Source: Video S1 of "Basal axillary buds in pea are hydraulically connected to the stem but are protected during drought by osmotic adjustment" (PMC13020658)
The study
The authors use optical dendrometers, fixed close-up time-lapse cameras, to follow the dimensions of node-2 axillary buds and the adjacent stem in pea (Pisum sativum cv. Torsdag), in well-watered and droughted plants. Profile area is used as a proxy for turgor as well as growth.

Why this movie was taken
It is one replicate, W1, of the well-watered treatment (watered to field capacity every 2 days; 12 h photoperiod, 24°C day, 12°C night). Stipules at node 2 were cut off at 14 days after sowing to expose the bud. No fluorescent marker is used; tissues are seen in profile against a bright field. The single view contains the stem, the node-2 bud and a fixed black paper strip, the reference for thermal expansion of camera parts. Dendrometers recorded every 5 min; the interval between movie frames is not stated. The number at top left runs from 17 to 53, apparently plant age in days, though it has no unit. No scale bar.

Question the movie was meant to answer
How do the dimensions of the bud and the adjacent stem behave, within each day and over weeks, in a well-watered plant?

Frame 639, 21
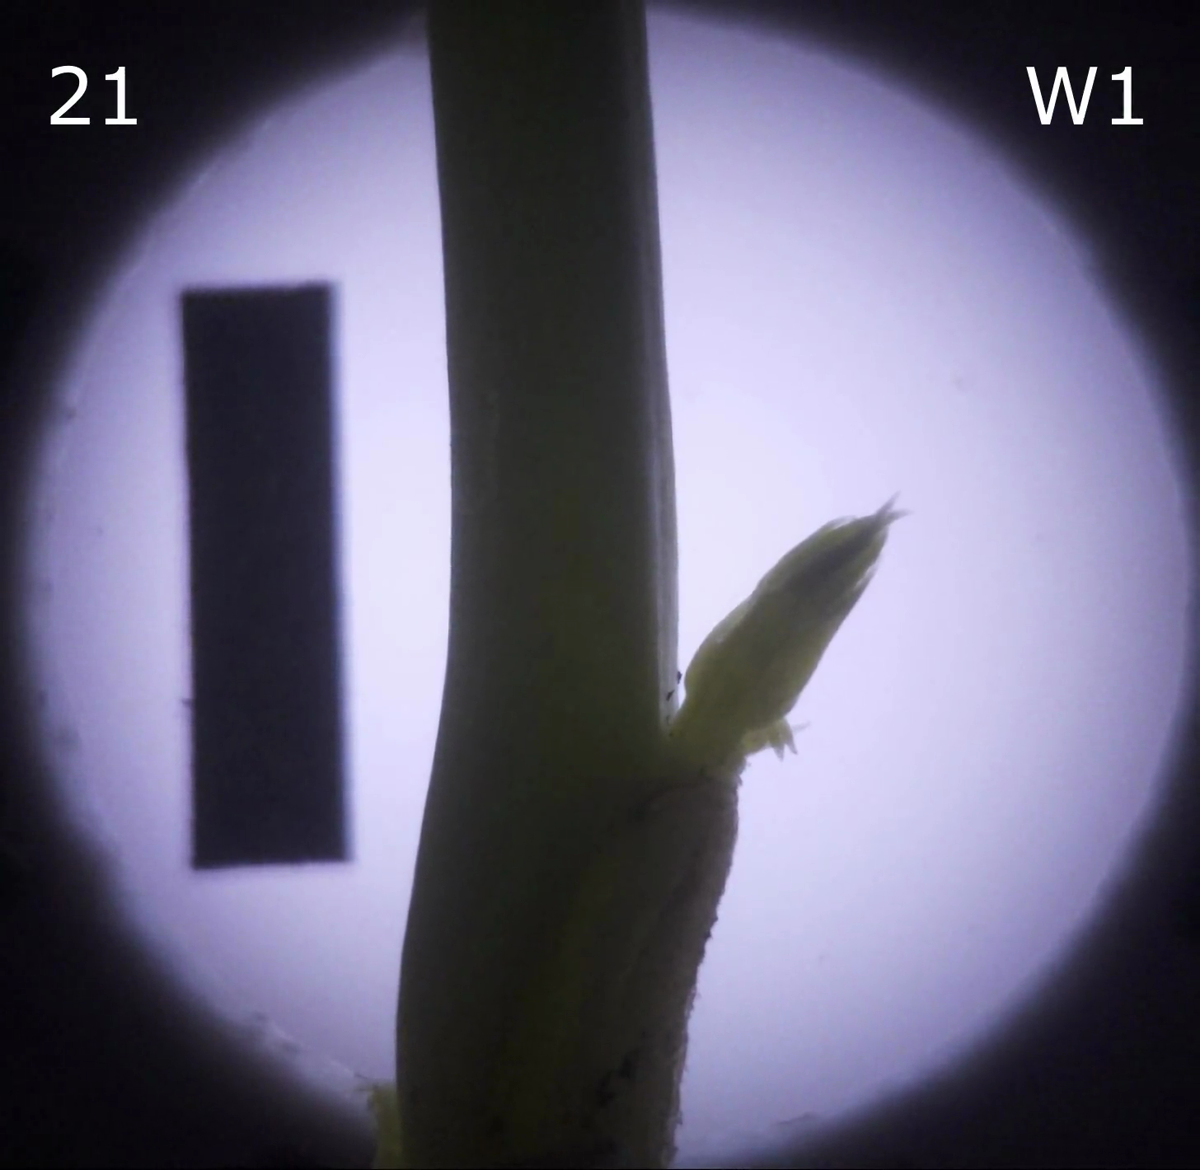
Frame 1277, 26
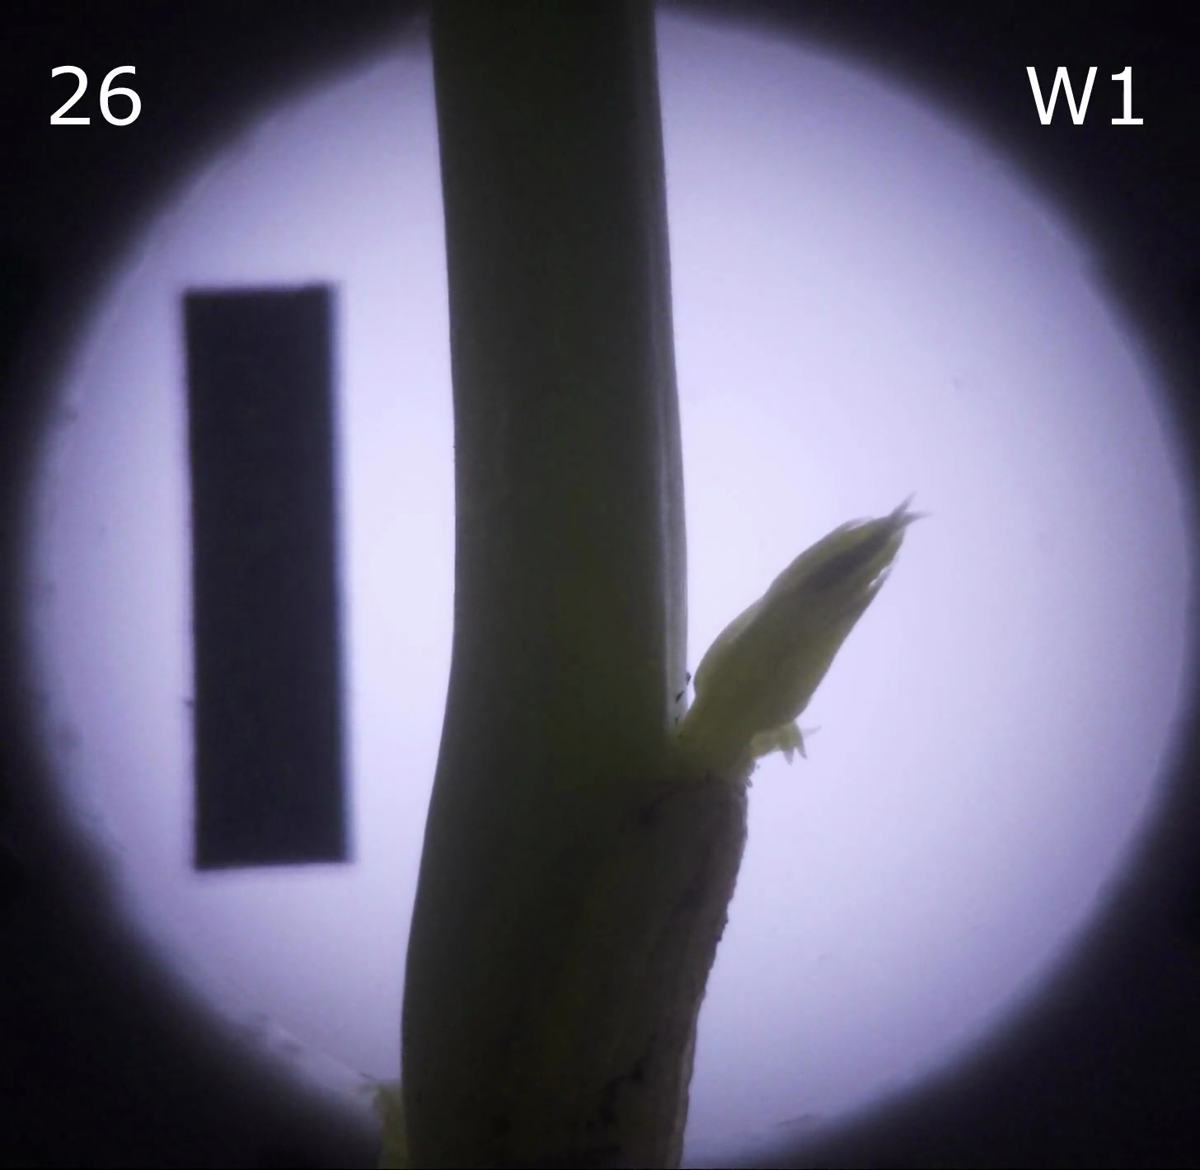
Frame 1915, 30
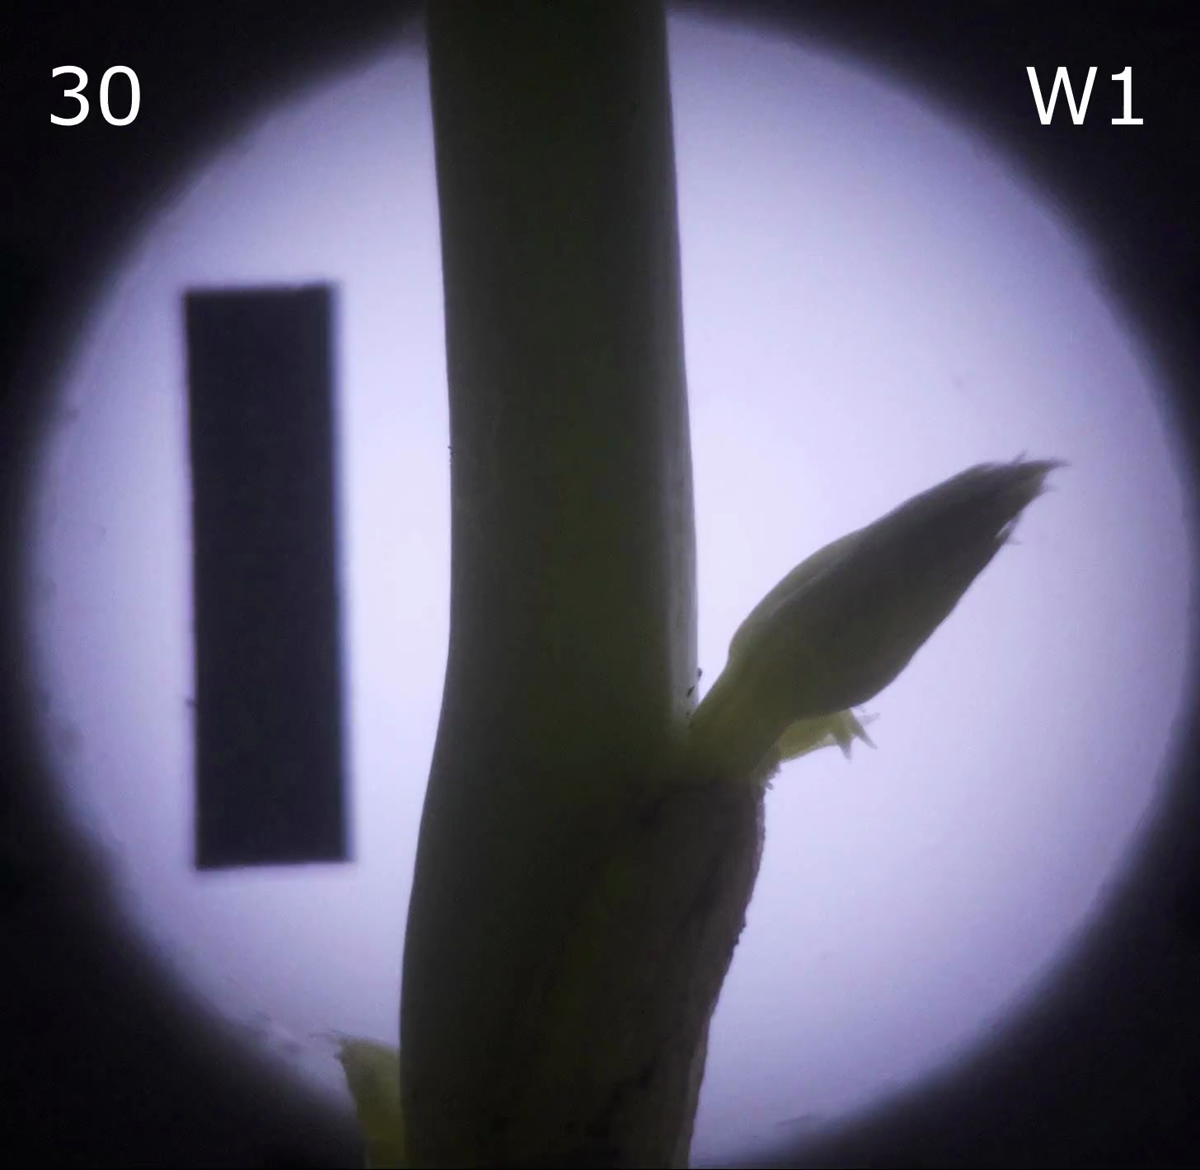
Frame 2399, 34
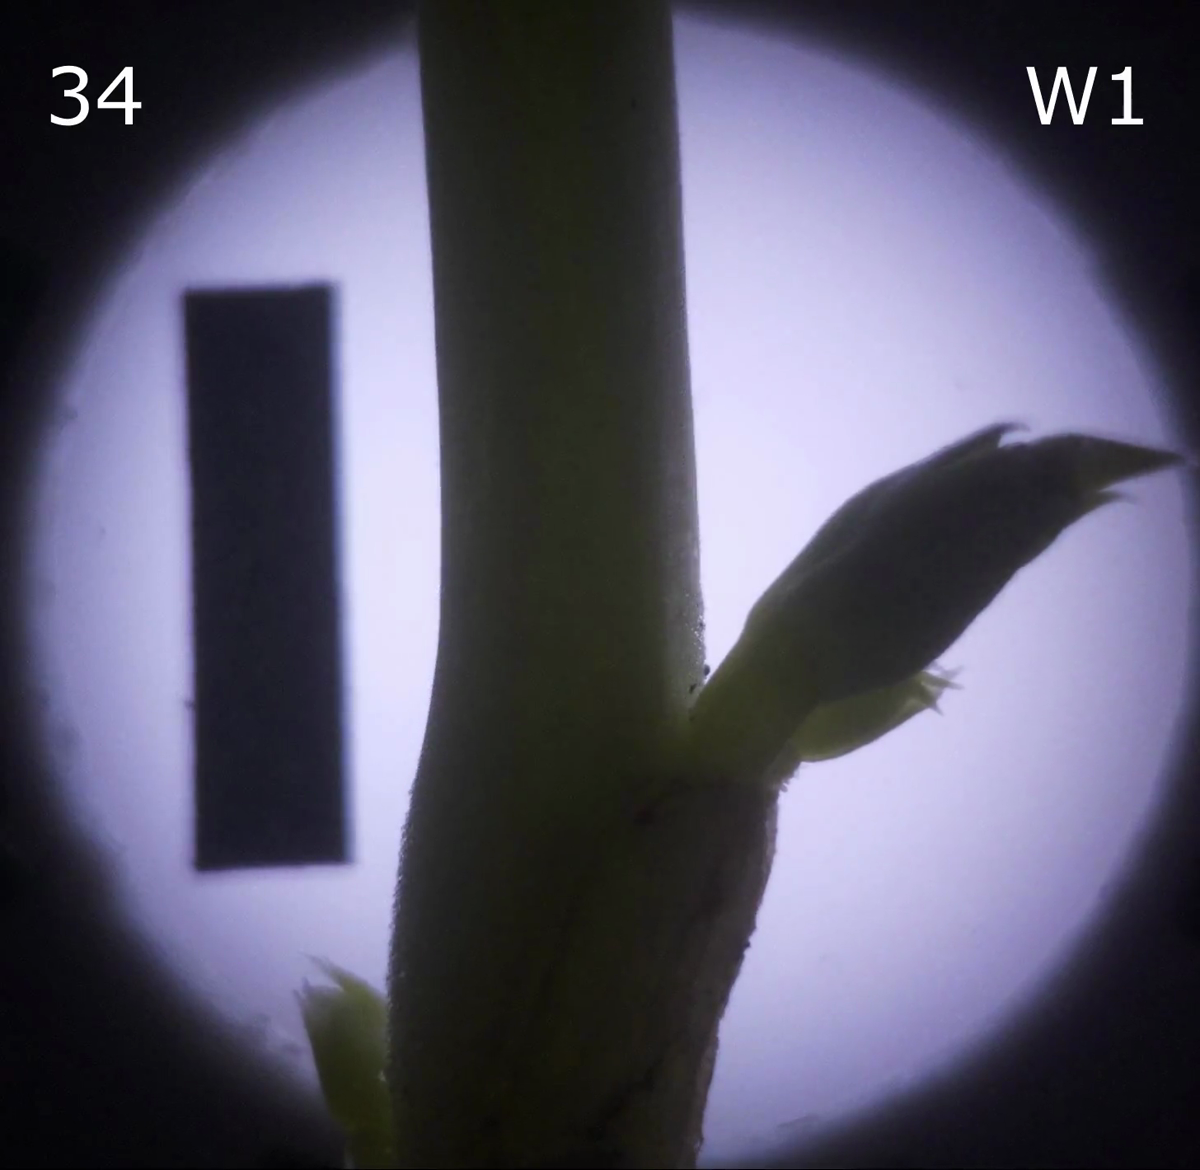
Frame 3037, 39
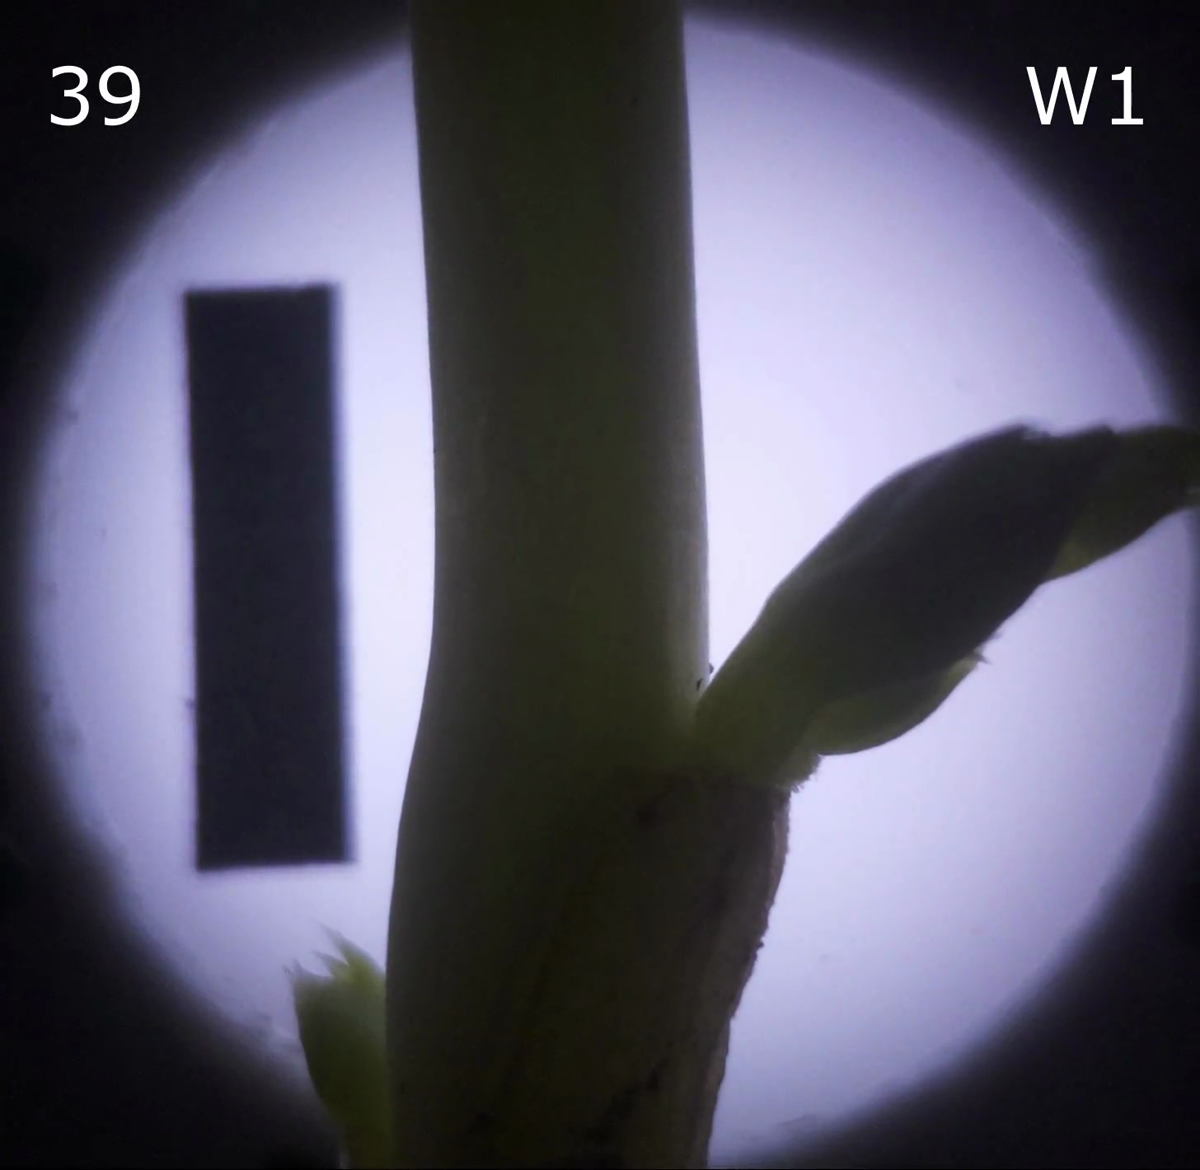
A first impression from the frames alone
Outgrowth comes in separate surges that two nodes share, suggesting a plant-wide signal. Seen: the node-2 bud barely changes to frame 1449, enlarges by frame 1739, surges by frame 1884, is nearly flat to frame 2029, then steps up again by frames 2174 and 2464. The lower-node shoot is a sliver until about day 29 and enlarges over the same days. The notes report similar surge days in W2. Established knowledge: auxin, strigolactone, cytokinin and sugar status can act on many buds at once. Inference: release is gated by a plant-wide cue. Agreement between plants raises the possibility of an external clock such as the two-day watering, nutrients or a chamber event. One plant cannot separate these.

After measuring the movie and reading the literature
Pea buds in separate plants surge on one day
In this glasshouse time-lapse, buds of four of five watered pea plants, and a second shoot on one of them, surged within hours of each other on one day, and three of the plants also matched on other days, so a cue from outside the plants is more likely than a signal inside one plant, though the cue is untested.

The tests that would name a cause, light and watering logs or staggered watering, cannot be run on these movies. What follows concerns timing only.

The node-2 bud of W1 grows in bursts. The clock is regular and the reference strip steady, so the steps are real. The bud pulses at clock days 27.8, 28.8, 29.7, 32.5 and 34.4 and nearly stops at about 31.3. The lower-node shoot, visible by eye in a check, pulses at 29.7, 32.6 and 34.4. It misses the bud's first pulse, so release of the two nodes is not simultaneous. Their rates correlate at 0.58, but at daily resolution the shoot's match with the watered buds is lost without day 29. The observation is partly confirmed.

The link is not special to the plant. W1's shoot follows the buds of W3 (0.64) and W2 (0.51) about as well as its own (0.58), W4 less (0.34), and W5 and D5 not at all. The day-29.7 surge occurs in 4 of 5 watered plants, peaking within hours, and these four nearly stop together around day 31. When days are shuffled only within the growth period, W1-W3 still agree without day 29 (p = 0.003-0.006), while adding W4 weakens this to p = 0.004-0.07. So one surge is shared by 4 of 5 watered plants; matching on further days is secure for 3 of 5. W5 is negative, and droughted D5, the only droughted movie opened, does not agree significantly.

Separately potted plants cannot share a hormone, so a cue from outside is more likely than a signal confined to one plant. That is inference. The plants stood under natural plus supplementary light, and light through sugar supply is a known control of bud outgrowth, but my only proxy, daytime stem shrinkage, did not support it on the same day. Strict two-day watering is disfavoured, since pulse days are odd and even. Sampling of neighbours or rotation may coincide with day 29, but the movie clock and the Fig. 1 axis differ by two days. Common age plus chance remains a real rival.

The paper plots the steps in Fig. 1b and calls them sporadic; its text does not mention agreement between plants or the second shoot. Figs 2 and 4 add nothing on bursts in watered buds. Fig. S1 could not be opened. The nearest outside paper opened, PMC10231355, follows single pea buds after treatments. What is left as new is modest: a timing match between intact plants, cause untested.

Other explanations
(a) Same-age programme plus a daily rhythm and chance, about 22%: five plants sown together may be released at the same age. For: the shared evidence is dominated by one day, and W4 adds little without it. Against: W1-W3 still agree when days are shuffled within the growth window (p = 0.003-0.006 without day 29), and four plants share a pause at day 31.
(b) Handling event (weekly bench rotation, or predawn sampling of neighbours), about 13%. For: sampling at age 27 on the Fig. 1 axis is clock day 29; figure 4 draws rehydration after day-48 sampling, favouring that axis. Fig. 4a also shows watered-plant xylem potential lowest at day 27. Against: Methods state no water from day 20 to 50, which fits the movie clock instead, so dates are uncertain by two days; only one pulse is explained.
(c) Strict two-day watering, about 7%: pulse days 24, 27, 29, 32, 34 mix odd and even; mean detrended gain is equal for both (0.04, -0.03). An irregular schedule is not excluded.
(d) Signal confined to one plant as first cause, about 2%: no within-plant excess. Hormones may still relay the cue.
(e) Artefact, about 1%: regular clock, steady strip, separate cameras, same steps in the authors' Fig. 1b.

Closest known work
Nearest: PMC13020658 (source, opened in full): the same steps are plotted and called sporadic; left as new are the timing match between plants, its test, and the second node. Nearest outside it: PMC10231355 (opened, passages only): pea node-2 buds by hourly time-lapse, sugars and cytokinin in release, gibberellin in sustained growth; treated or decapitated plants, no between-plant timing in the passages read. PMC5335751 (opened, passages only): time-of-day gene expression in pea node-2 buds; no growth bursts in passages read. PMC5641359 and PMC6813921 (abstracts only): light level and outgrowth, in rose and as a review; the known kind to which an outside cue would belong. Literature searches found no day-matched surges among intact plants, but cover only titles and abstracts of open papers.

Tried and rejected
Against my reading: the shoot-bud match loses significance without day 29; W4 agreement without day 29 is weak (0.16-0.50) and the W1-W4 group falls to p = 0.07 for days 27-34 without it; D5 not significant; W5 negative; same-day stem shrinkage does not predict bud gain; stem growth relates only weakly (r 0.29-0.48, p 0.06-0.25 in W1-W4; none in W5, D5); fixed-window interior area did not show the day-29.7 peak in W3 and W4 (window gains 0.6% and -0.1%) and gave W1-W3 r = -0.06, W1-W4 -0.28. I judge that window unsuitable because elongating buds slide through it, but it is a contrary measurement; for W4 the authors' own trace shows the step.
Also rejected: dropped frames; two-day parity; weekly phase, carried by day 29; stem droplets as a watering marker, which recur on many mornings and look like condensation. Earlier circular-shift test gave p = 0.0003 but its null includes days before release, so I now rely on the stricter within-window shuffle. First measurement run saved nothing and was repeated in a check.

